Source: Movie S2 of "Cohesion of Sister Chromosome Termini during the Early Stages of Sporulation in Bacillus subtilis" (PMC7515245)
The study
The authors film live Bacillus subtilis cells during sporulation, when a cell divides asymmetrically into a small prespore and a large mother cell, each receiving one chromosome. They follow the terminus region of the chromosome in wild-type and mutant cells.

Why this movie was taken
It follows the terminus at finer time resolution, for timing measurements. The strain is CRW447, in a wild-type background. Red is TetR-mCherry bound to a tetO array at 171°, near the terminus; green is WALP23-GFP, which labels the cell membrane, including division septa. Single panel, red and green overlaid. Cells are held in a microfluidic chamber at 32°C and imaged every 90 s. The caption gives 2 to 5.5 h after resuspension in sporulation medium, but 60 frames at 90 s would cover only about 90 min, so the exact period is unsure. The caption states a 1 µm scale bar.

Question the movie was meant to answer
Where are the labelled chromosome termini over time relative to the membrane and any septum, and do their number or position change?

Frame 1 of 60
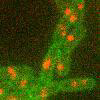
These *Bacillus subtilis* cells have been starved into sporulation, in which each rod lays down a septum near one pole and partitions two chromosome copies between a small prespore and a large mother cell. From other work, the two chromosomes stretch along the cell with their origins held at opposite poles and their termini near the middle. The polar septum therefore closes around only about 30% of the prespore's chromosome [PMC6593407], and the DNA pump SpoIIIE drives the rest through, the terminus arriving last. TetR-mCherry marks the 171° locus near that terminus, and WALP23-GFP shows the membranes it must cross. Because SpoIIIE strips proteins from the DNA it pumps [PMC3646729], a transferred terminus may first show up as a focus lost from the mother cell, not as one gained in the prespore.

Here the cells lie in touching chains, each carrying compact terminus foci. Several foci sit as close pairs, as in the cell at far left and the one at the right end of the lower chain. These could be freshly replicated sister termini still near each other, or single termini in adjacent cells. The membrane signal is diffuse, with a short brighter patch between the central cells that may be a septum or merely abutting envelopes. No polar septum is resolved, so I cannot yet assign any terminus to a prespore or mother cell.

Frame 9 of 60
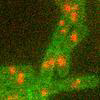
The termini are still mobile within the cell bodies over these roughly 12 minutes, with sister copies probably moving together and apart rather than being pumped across a septum. In the left of the two central neighbours, the TetR-mCherry signal goes from elongated to a single compact spot and then to two touching foci. This fits two 171° loci closer together than the microscope can usually separate, so the split alone is not evidence of new replication. Its neighbour's focus broadens late and may also hold two copies.

In the lower-right cell, two separate termini close to near contact and stay close. That favours a shared cytoplasm with no membrane between them, though overlapping cells could mimic it. Such motion probably reflects chromosome relaxation and active reorganisation, since SpoIIIE transport would carry a locus one way.

The weak WALP23-GFP brightening between the central cells persists without sharpening into a band. It lies where their rounded ends overlap, so it is probably doubled envelope, not a septum. No terminus can yet be assigned to a prespore.

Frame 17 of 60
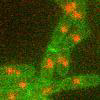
A septum is now assembling in the left of the two central cells. WALP23-GFP condenses into a narrow band across the cell body, roughly doubling in contrast within about 3 min around 17 min, and the band then persists. It lies within about half a cell width of the cell's rounded end, so it is probably the polar septum, with the long compartment becoming the mother cell. Overlap with the next cells leaves a division between chained cells possible.

The cell's two termini stay together on the long, mother-cell side, about one cell width from the band, and merge and partly separate again. Both are expected there before SpoIIIE has pulled the prespore's copy across; no crossing is seen.

In the lower-right cell a fainter membrane line has appeared near midcell, beneath the merged termini, and may be the start of an ordinary symmetric division.

Elsewhere termini merge and part reversibly, so changing spot counts mostly reflect distance, not replication. At far left, an elongated signal separates: one part joins the neighbouring focus, the other stays apart, so it may have combined termini from two adjacent cells.

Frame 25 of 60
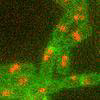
In the left central cell, a terminus has now reached the septum, as expected if SpoIIIE is reeling in the last of the prespore's chromosome. The WALP23-GFP band holds its place near the pole. The two termini start about one cell width away, begin shifting toward it from about 30 min, and in the last few minutes line up so that one touches the membrane with its sister just behind. Their combined TetR-mCherry signal has not fallen since the septum formed, so both copies are probably still on the mother-cell side. Because the sister advances too, the termini may be loosely tethered or the nucleoid may be shifting. The neighbour's pair shows no such approach.

In the lower-right cell, WALP23-GFP now forms a line spanning the cell width, about halfway between its free pole and the pinch at its other end. That position suggests ordinary midcell division instead of a sporulation septum. The two termini lie on either side by the end, as expected for sister chromosomes parted between two equal daughters, with no need for SpoIIIE to move one across.

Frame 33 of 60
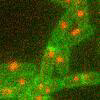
In the left central cell, one of the two terminus copies has probably just gone through the septum. The leading focus overlaps the edge of the WALP23-GFP band early on, and from then on a single compact spot remains against the membrane. The combined TetR-mCherry signal drops to about 60% of its earlier value and stays low, which simple overlap of two sisters would not explain, while other cells keep theirs. Diffuse signal in the mother-cell cytoplasm rises at the same time. SpoIIIE strips proteins from the DNA it pumps [PMC3646729], so TetR pulled off the moving array could be left behind in this way. No focus appears beyond the band, but the prespore may hold too little TetR to light the arriving array, so this neither proves nor rules out transfer. Movement out of focus is a weaker alternative.

A second septum appears in a cell of the lower-left group, near the end facing the central cells, with its terminus still well away.

In the lower-right cell, the termini repeatedly lie on opposite sides of the midcell membrane, sometimes overlapping it, which fits sisters separated by an ordinary division septum.

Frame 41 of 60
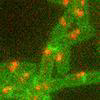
In the left central cell a single terminus is still held beside the septum, about 18 minutes after the second focus was lost. Its TetR-mCherry signal stays near half the earlier two-copy level and does not recover, so this is probably the mother cell's own terminus, left behind after the prespore's copy was pumped across. The diffuse signal in the mother cell also stays raised. The remaining terminus shifts toward the cell's side wall but not beyond the band, so something, perhaps a packed nucleoid or a loose tether, keeps it near. The septum keeps its thickness and slight slant.

In the lower-left group, the cell with the newer septum may be starting the same sequence: its terminus signal begins moving toward the membrane late in this interval, roughly 12 minutes after that septum appeared.

In the lower-right cell, one terminus lies on or beside the midcell septum and its sister moves near it on the other side or merges with it. The septum is about as thick as a focus is blurred, so this does not show a terminus passing through.

Among the upper cells, close pairs fuse and reopen, again indicating sister loci moving locally.

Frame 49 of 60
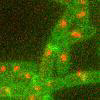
The left central cell still holds one terminus beside the septum, about 30 minutes after two were last resolved there. Its TetR-mCherry signal remains near half the earlier level, so one copy per mother cell now fits better than two overlapping sisters. A hold this long is too slow to be an array in transit: in other wild-type cells SpoIIIE moves a locus at 90° into the prespore in a mean of 11 min [PMC6593407].

A second cell, in the lower-left group, repeats the pattern. Its terminus signal moves toward its own septum, briefly shows as two foci, then settles as one dimmer focus a short distance from the membrane. This makes the loss of one copy after septation less likely to be a chance of focus in one cell.

In the lower-right cell, one terminus coincides with the midcell septum for most of the last 10 minutes while its sister stays just beside it.

In the upper cell at far left, an elongated signal opens abruptly at the end into two well-separated foci, so sister termini have probably parted along the cell. No septum is clear between them yet. An upper pair widens, then closes again.

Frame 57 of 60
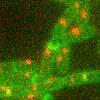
In the left central cell, the septum is probably starting to curve as engulfment begins. Over these 12 minutes the WALP23-GFP band thickens toward the polar, prespore side, while its edge facing the terminus hardly moves, and the margin at the side wall extends toward the pole, making a shallow cup that opens away from the mother cell. In other sporulating *B. subtilis* cells the septum bulges into the mother cell for about 20 min before the membrane edges migrate around the prespore [PMC5158138]. The lower-right cell's midcell septum stays thin throughout, so general brightening does not explain the change, though tilt and overlap remain possible. The terminus stays beside the membrane near the side wall.

At far left, a septum is assembling between the two termini that had just parted. They move far to either side of it, which looks like ordinary division with one terminus per daughter.

The neighbour's focus broadens, then resolves into two termini in the last 3 minutes or so, again two copies that had been unresolved.

In the lower-right cell, one terminus leaves the septum for several minutes while its sister remains there, as expected across a closed septum. The upper pair still opens and closes.

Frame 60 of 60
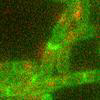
The sister termini move apart in several cells over these last minutes, and no TetR-mCherry focus appears beyond the polar septum. In the upper pair that has been opening and closing, one broad spot opens into two well-separated foci in a single 90 s step. The left central cell's neighbour keeps two termini. In the lower-right cell one terminus moves steadily away from the midcell septum while its sister stays there, and at far left the parted termini remain on opposite sides of their new septum, so both cells look like completed symmetric divisions.

In the left central cell, the remaining terminus drifts slightly away from the septum along the side wall, so any tether is loose. The septum stays bright and as thick as before. Its cup outline varies from frame to frame, so early engulfment remains probable but not proven.

In the final frame foci dim and smear in all cells while membranes stay sharp, so this is probably mCherry defocus rather than TetR leaving DNA. The movie ends without a visible prespore terminus, which this reporter may be unable to show.

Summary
Sporulating *B. subtilis* encloses part of one chromosome behind a polar septum. From other work, SpoIIIE then pumps in the rest, terminus last. TetR-mCherry marks the 171° locus and WALP23-GFP the membrane.

From the start, termini in many cells merge and part reversibly, so spot number alone mostly reflects spacing. In the left central cell, a WALP23-GFP band forms within about 3 min and is clear by 18 min, close to one pole, with both termini on the long side about one cell width away. From about 30 min they move toward it, and by 36 min one touches it. Between about 38 and 45 min two foci become one, their combined signal falls by nearly half and stays low, and diffuse TetR-mCherry rises in the mother cell. The remaining terminus stays near the septum to the end, drifting off slightly. The septum thickens late toward the prespore side, probably early engulfment. A lower-left cell appears to repeat this, with a septum at about 45 min. The lower-right cell and the upper cell at far left instead build septa between separated termini, probably ordinary divisions. In the last frame (about 88 min) foci blur throughout, probably from mCherry defocus.

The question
Largely yes. In the left central cell, two termini sit away from the new polar septum (frame 17), reach it (frame 25), become one focus of about half the signal (frame 33) and remain one (frames 41–57). The best reading is that one copy entered the prespore about 25 to 30 min after the septum appeared, leaving the mother cell's terminus beside it. This is inferred from loss: no focus is seen in the prespore. That absence is weak evidence, because the study used a strain with *tetR* moved near the origin to reveal the prespore terminus. The study's wild-type movie at longer intervals shows a similar approach and drop in signal, whereas in its *spoIIIE36* movie the terminus stays about one cell width from the septum with steady signal, so the approach probably depends on the pump. In the lower-right cell the septum is near midcell and separates two termini; it is not evidence for transfer. Frame 60 is unreliable for foci.

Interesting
1. Half the terminus signal vanishes at the septum while diffuse TetR-mCherry rises in the mother cell. SpoIIIE may strip TetR from the moving array and leave it behind. Confidence is good for the loss, moderate for the cause. Filming SpoIIIE-GFP with the terminus, plus TetR made in the prespore, would test it.

2. Both termini advance toward the septum together, and the one left behind stays near it for about 40 min. Sisters may be linked, or the nucleoid may be drawn along as its twin is pumped out. Confidence is moderate. Labelling the origin as well, with faster three-dimensional imaging, would show whether the termini move independently.

3. Polar and apparently symmetric septa form side by side within the same 90 min. Neighbours may differ in when they commit to sporulation, although some cell ends lie out of view. Confidence is moderate. A reporter for Spo0A activity or prespore σF would show which cells have committed.

